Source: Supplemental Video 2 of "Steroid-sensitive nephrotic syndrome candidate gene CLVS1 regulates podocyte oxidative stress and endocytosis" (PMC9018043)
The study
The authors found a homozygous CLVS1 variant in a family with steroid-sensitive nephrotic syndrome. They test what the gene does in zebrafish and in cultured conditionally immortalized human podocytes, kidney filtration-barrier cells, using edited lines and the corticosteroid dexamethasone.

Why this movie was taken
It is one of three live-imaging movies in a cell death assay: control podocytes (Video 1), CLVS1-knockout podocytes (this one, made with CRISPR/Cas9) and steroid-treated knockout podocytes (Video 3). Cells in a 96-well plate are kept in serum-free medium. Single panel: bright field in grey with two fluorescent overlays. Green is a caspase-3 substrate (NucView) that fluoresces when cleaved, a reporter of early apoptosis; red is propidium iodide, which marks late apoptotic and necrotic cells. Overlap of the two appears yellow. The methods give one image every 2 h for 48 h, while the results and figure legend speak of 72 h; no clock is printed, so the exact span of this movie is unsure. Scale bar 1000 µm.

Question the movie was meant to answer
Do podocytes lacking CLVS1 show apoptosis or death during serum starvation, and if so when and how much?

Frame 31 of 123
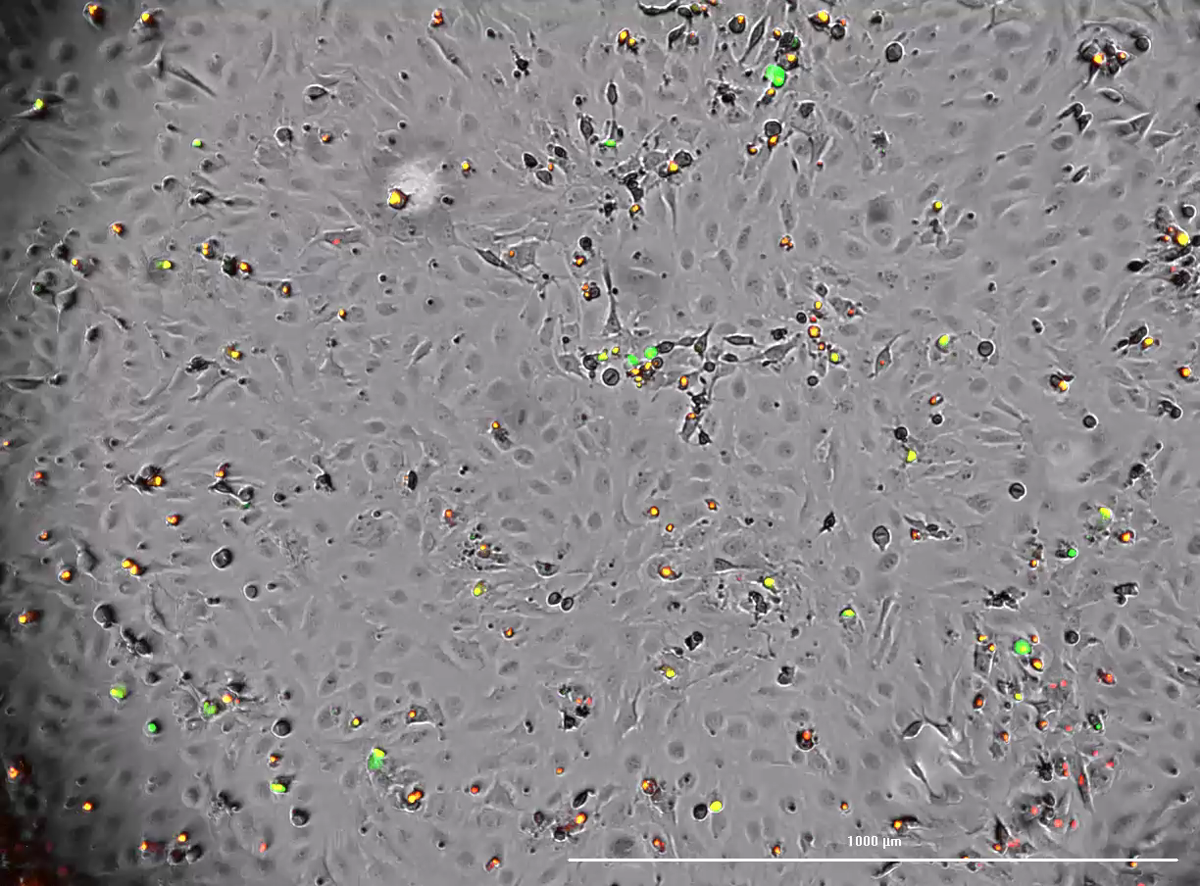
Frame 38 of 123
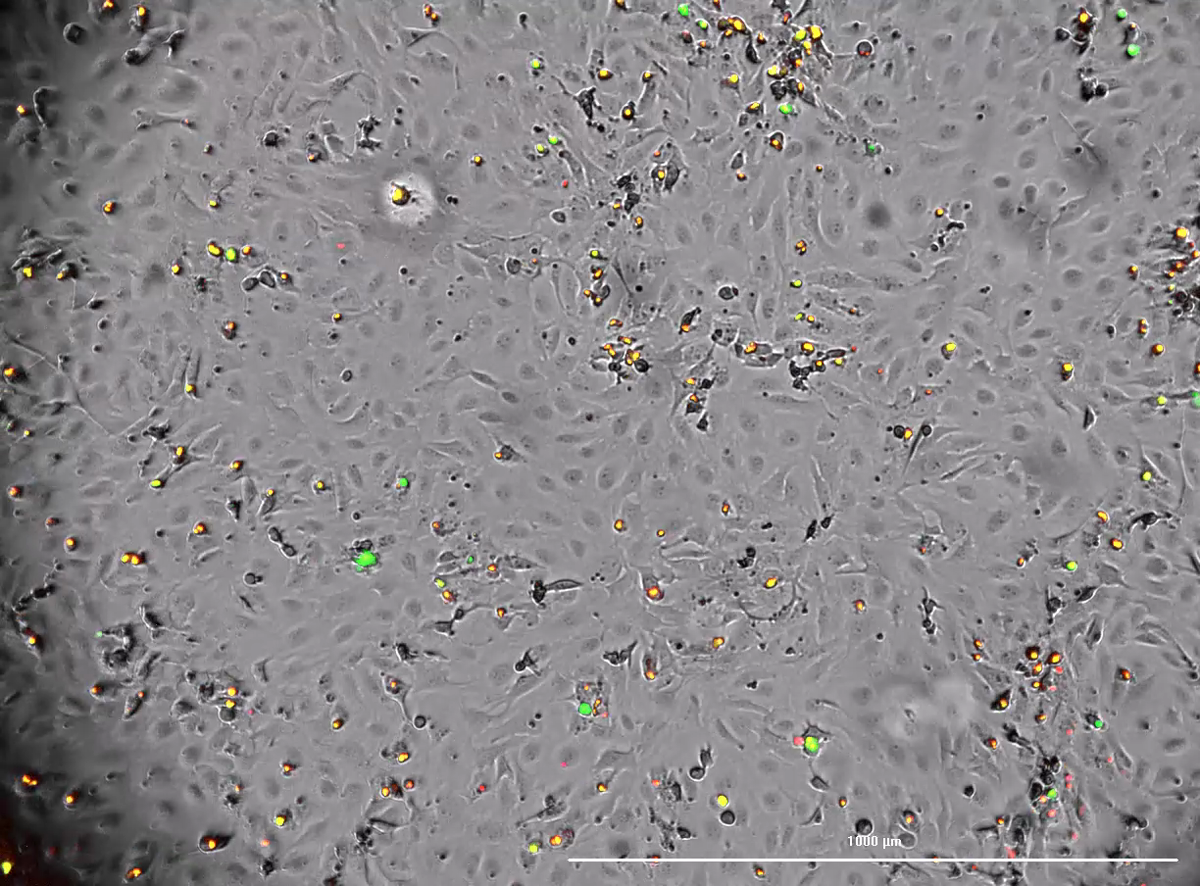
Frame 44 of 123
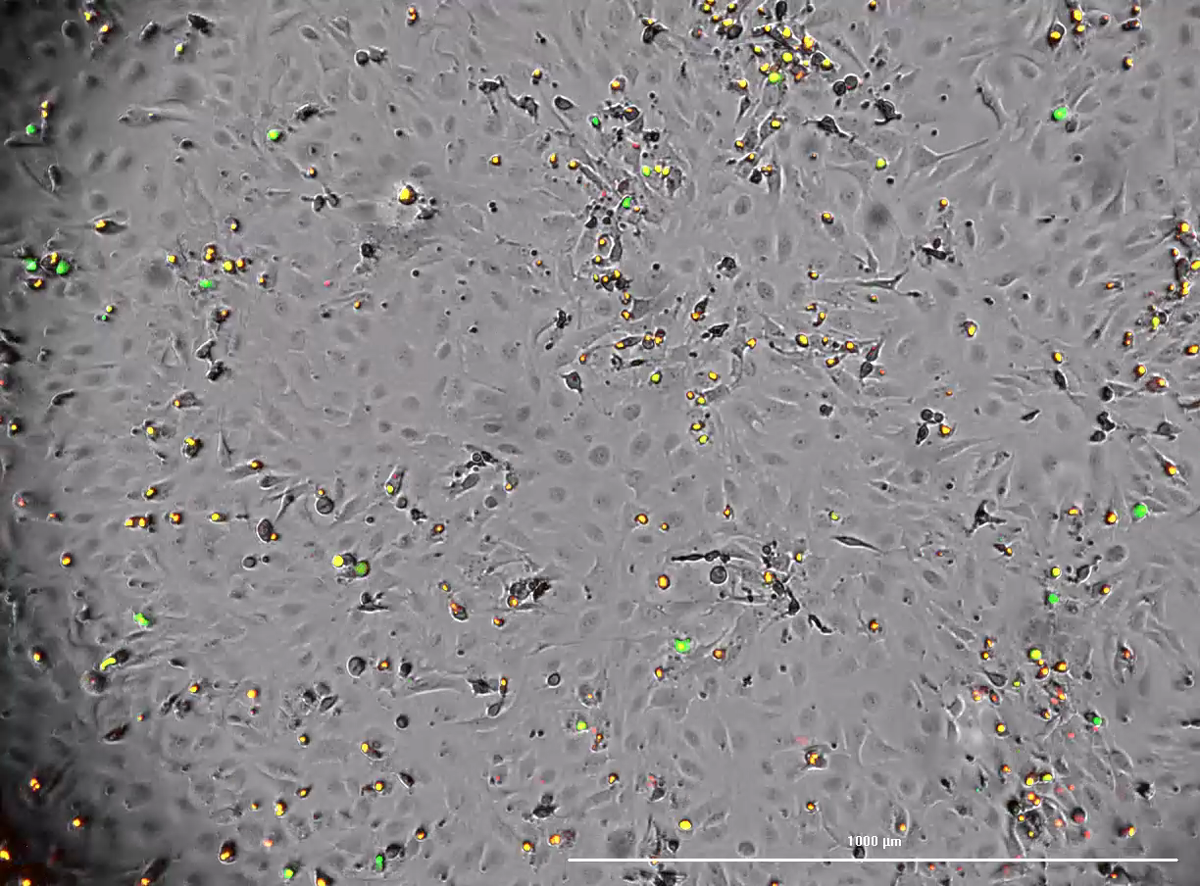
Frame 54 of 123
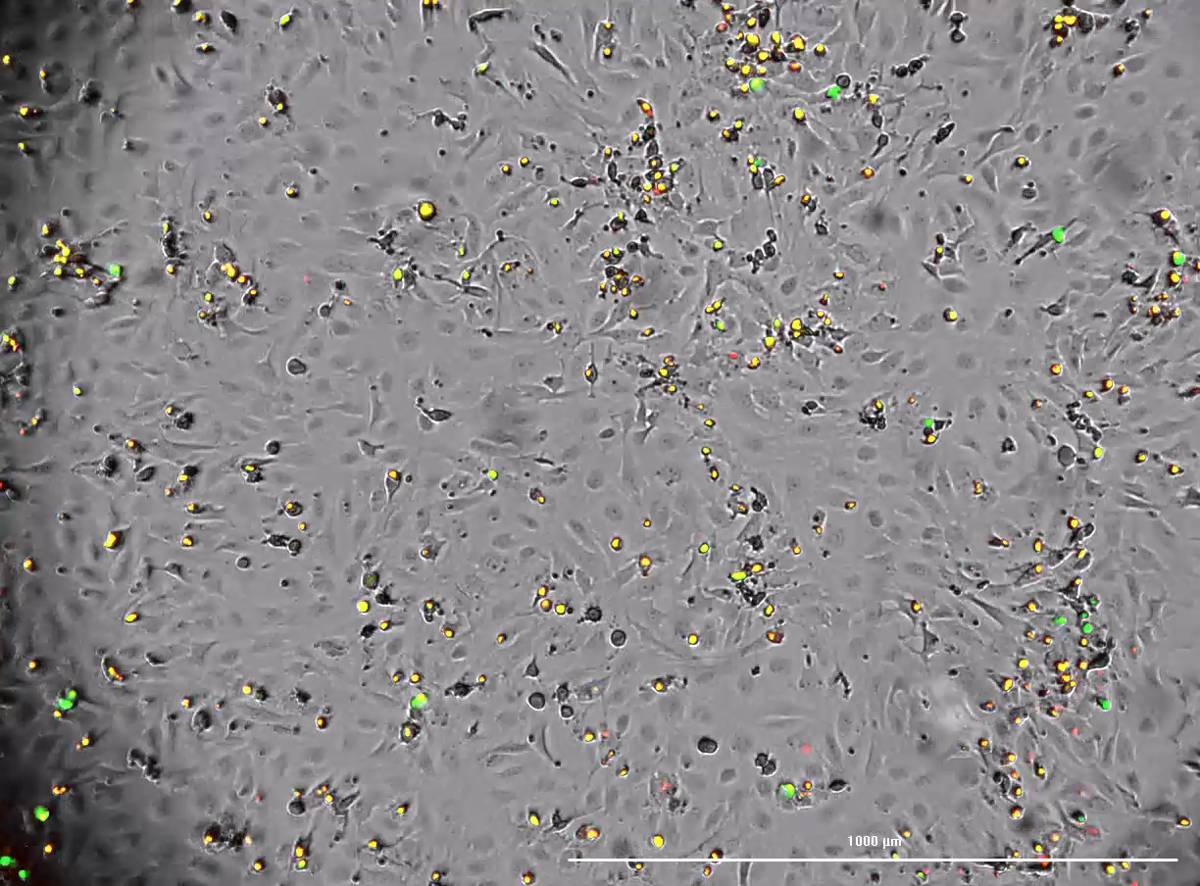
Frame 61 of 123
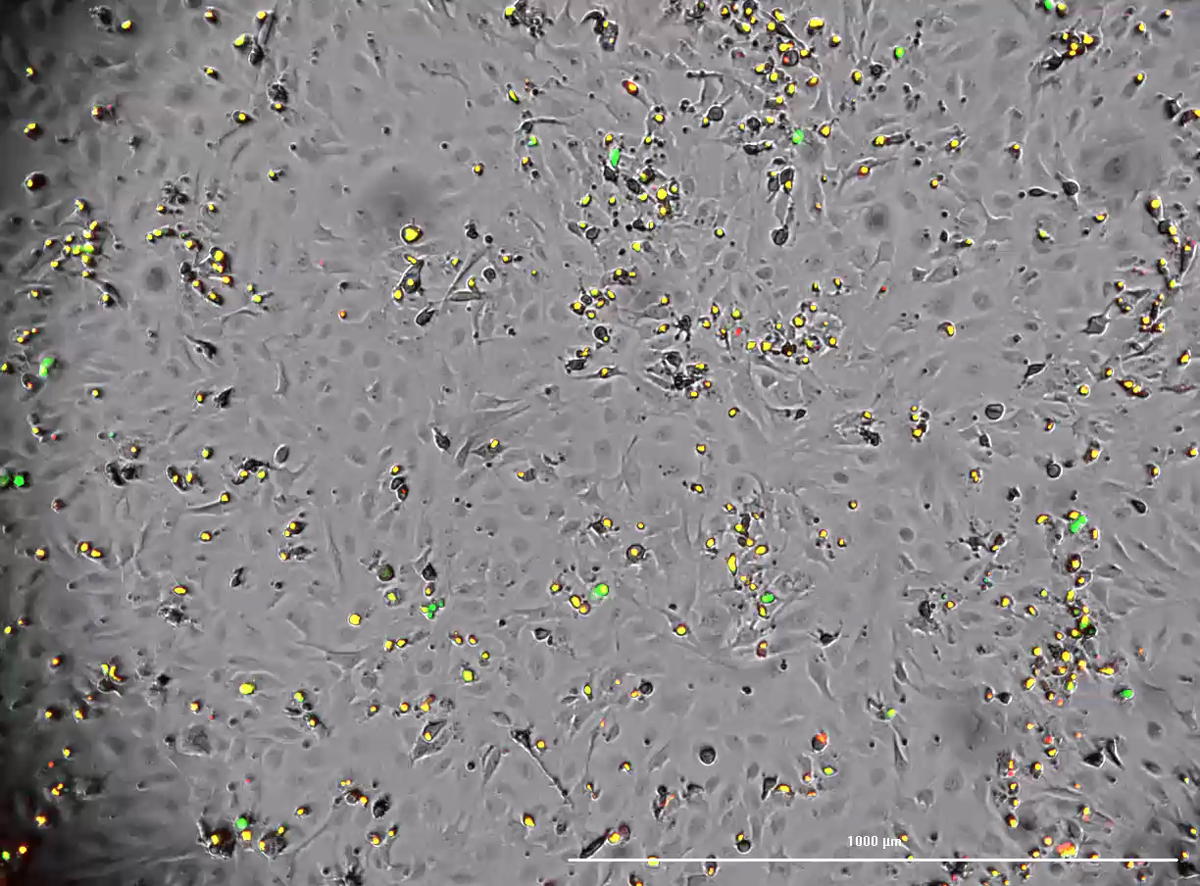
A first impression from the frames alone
Possible second long-lived NucView-positive podocyte that excludes propidium iodide. Seen: a small NucView-positive, largely propidium iodide-free body recurs at nearly the same place in the close-ups of frames 31, 35, 38, 42, 44, 52, 54, 59, 61, 66, 68, 73, 74, 76, 79 and 81-83. It shifts slowly toward the field edge and looks elongated near frames 79-81, while neighbours become double-labelled. If it is one cell, the state lasts about 30 h at 2 h per image. The summary treats the slow cell left of centre as a lone exception, so a second one would suggest a minor subpopulation with caspase activity but an intact membrane. Known: cells can survive limited caspase activity in other systems. Inference: sublethal caspase activation or a very slow death. Continuity is uncertain because the patch is crowded, frame 49 shows propidium iodide touching it, and frame 68 shows two such bodies.

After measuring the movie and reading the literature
One dying podocyte stays sealed for a day
In one well of starved kidney cells lacking CLVS1, a single caspase-marked body kept out a death dye for at least 22 hours and probably about 30, while most labelled neighbours let it in within a few hours; it probably leaked in the end, and similar long-lasting bodies also occur in the steroid-treated well.

The test that would separate a living cell from a sealed corpse, a viability dye or serum restoration, cannot be run on this movie. What can be tested is whether one body persists, and it does.

Most labelled podocytes in this starved knockout well turn green with NucView and soon admit propidium iodide. Summed green-only counts over final labelled objects give a mean green-only time of 1.1-1.5 h, below the 2 h interval; 12 of 190 fresh onsets still had a green-only nearest neighbour at +4 h. Against that, one body at the right margin is extreme: 1 of 441-864 tracks lasts 11 or more images, the same one under all five settings.

The 123 frames are 37 images, matching the legend's 2 h for 72 h. The body appears at 18 h and through 38 h is the only green-only object within 45 pixels. Red stays near background through 40 h while green area and brightness rise more than fivefold by 38 h. The red touching it at 28 h is a neighbouring nucleus. At 40-42 h a second green body comes close; distance does not settle identity, and size and brightness favour the green one, although the other body's own size varied twofold. On that link PI enters from 42 h and label is fully double at 50 h. So 22 h is firm and about 30 h probable.

The reader's observation is confirmed; the interpretation is only partly supported. Slow death fits. Survival does not fit the favoured ending, and a minor subpopulation is not established: moderately long tracks exceed chance, but only one is very long. The earlier left-of-centre cell carries partial red. The effect is not knockout-specific: steroid-treated knockout cells show 0-3 such long tracks of 180-212, control 0 of 303-365, and mean green-only time was, if anything, shorter in the untreated knockout. These are single wells.

The best explanation is very slow apoptosis, or a sealed corpse or apoptotic body, with late secondary necrosis. A related dye stays on DNA of dead cells, so green does not report current activity. PI below the display threshold cannot be excluded.

The paper plots population percentages only. Survival of executioner-caspase activity and variable progression to secondary necrosis or apoptotic bodies are known. What remains is one instance of a day-long lag in a podocyte, cause untested. Raw PI intensities, 10 min imaging, a mitochondrial dye and serum restoration would decide.

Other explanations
1. Sealed fragment or corpse lying on or carried by another cell (within the 70%, not separable): for, round, beside a dark mass, PI-free; against, green area grows over fivefold to nucleus size (about 19 µm equivalent diameter at 38 h, overlay-inflated).
2. Living podocyte tolerating sublethal caspase activity before later death: about 15%. For, PI-free 22 h or more, movement, elongation. Against, never spread; cleaved dye persists on DNA and does not show current activity; PI-positive on the favoured track. Lasting survival or recovery: under 3%.
3. Succession of different cells: very unlikely for 18-38 h (sole candidate within 45 px; shuffle control), about 3% for the whole sequence. A swap at 40-42 h, with the original becoming yellow, is about 20%, and would leave 22 h.
4. PI hidden below the display threshold or blocked from DNA: about 10%. PI is visible in adjacent nuclei in the same images, so the channel works, but raw intensity is not available.

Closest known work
Nearest: PMC9942801 (passages opened): HeLa cells can survive direct executioner-caspase activation, and a total activity that kills can be tolerated if slow. Same: caspase reporter on while the cell stays intact for hours, with cell-to-cell variation. Differs: living, spread survivors; ours is compact and probably ends PI-positive.
PMC5216131 (passages opened) and PMC6288192 (passages opened): caspase activation followed by secondary necrosis, or break-up into apoptotic bodies. Same: order of events. Differs: macrophages, Jurkat and THP-1, hours rather than a day.
PMC4683324 (opened): a related caspase-3/7 dye binds nuclear DNA, and dead attached cells stay labelled. Explains why green persistence is not ongoing activity; no PI lag.
PMC12697764 (opened by keyword only, no match). PMC4355673 and PMC6170572 (search openings only): anastasis and non-apoptotic caspase activity.
Left as new: only the single instance of a 22-30 h lag in a starved human podocyte; no podocyte paper on this came up.

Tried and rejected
Frame duplication: durations counted on 37 distinct images. First nearest-neighbour track jumped to the yellow body at 42 h; reassigned on size and brightness, which is not decisive. Local drift correction failed at 40-42 h.
A subpopulation: tracks of 6 or more images number 2-14 in KO by setting, against shuffled means of 0-1.6, so moderately long cases are real, but only one is 11 or longer. The already noted large dim cell left of centre has ratio about 0.2-0.4 at 58-72 h, not cleanly PI-free; it reaches 10 images from 22 h only with the 0.8 threshold. The 42-54 h track sits in a crowded patch.
Against KO-specificity: mean green-only time was longer in control (2.5-2.9 h) and steroid KO (3.7-4.2 h) than in KO (1.1-1.5 h), and steroid KO has up to 3 very long tracks. Single wells, unknown display scaling: a lead only.

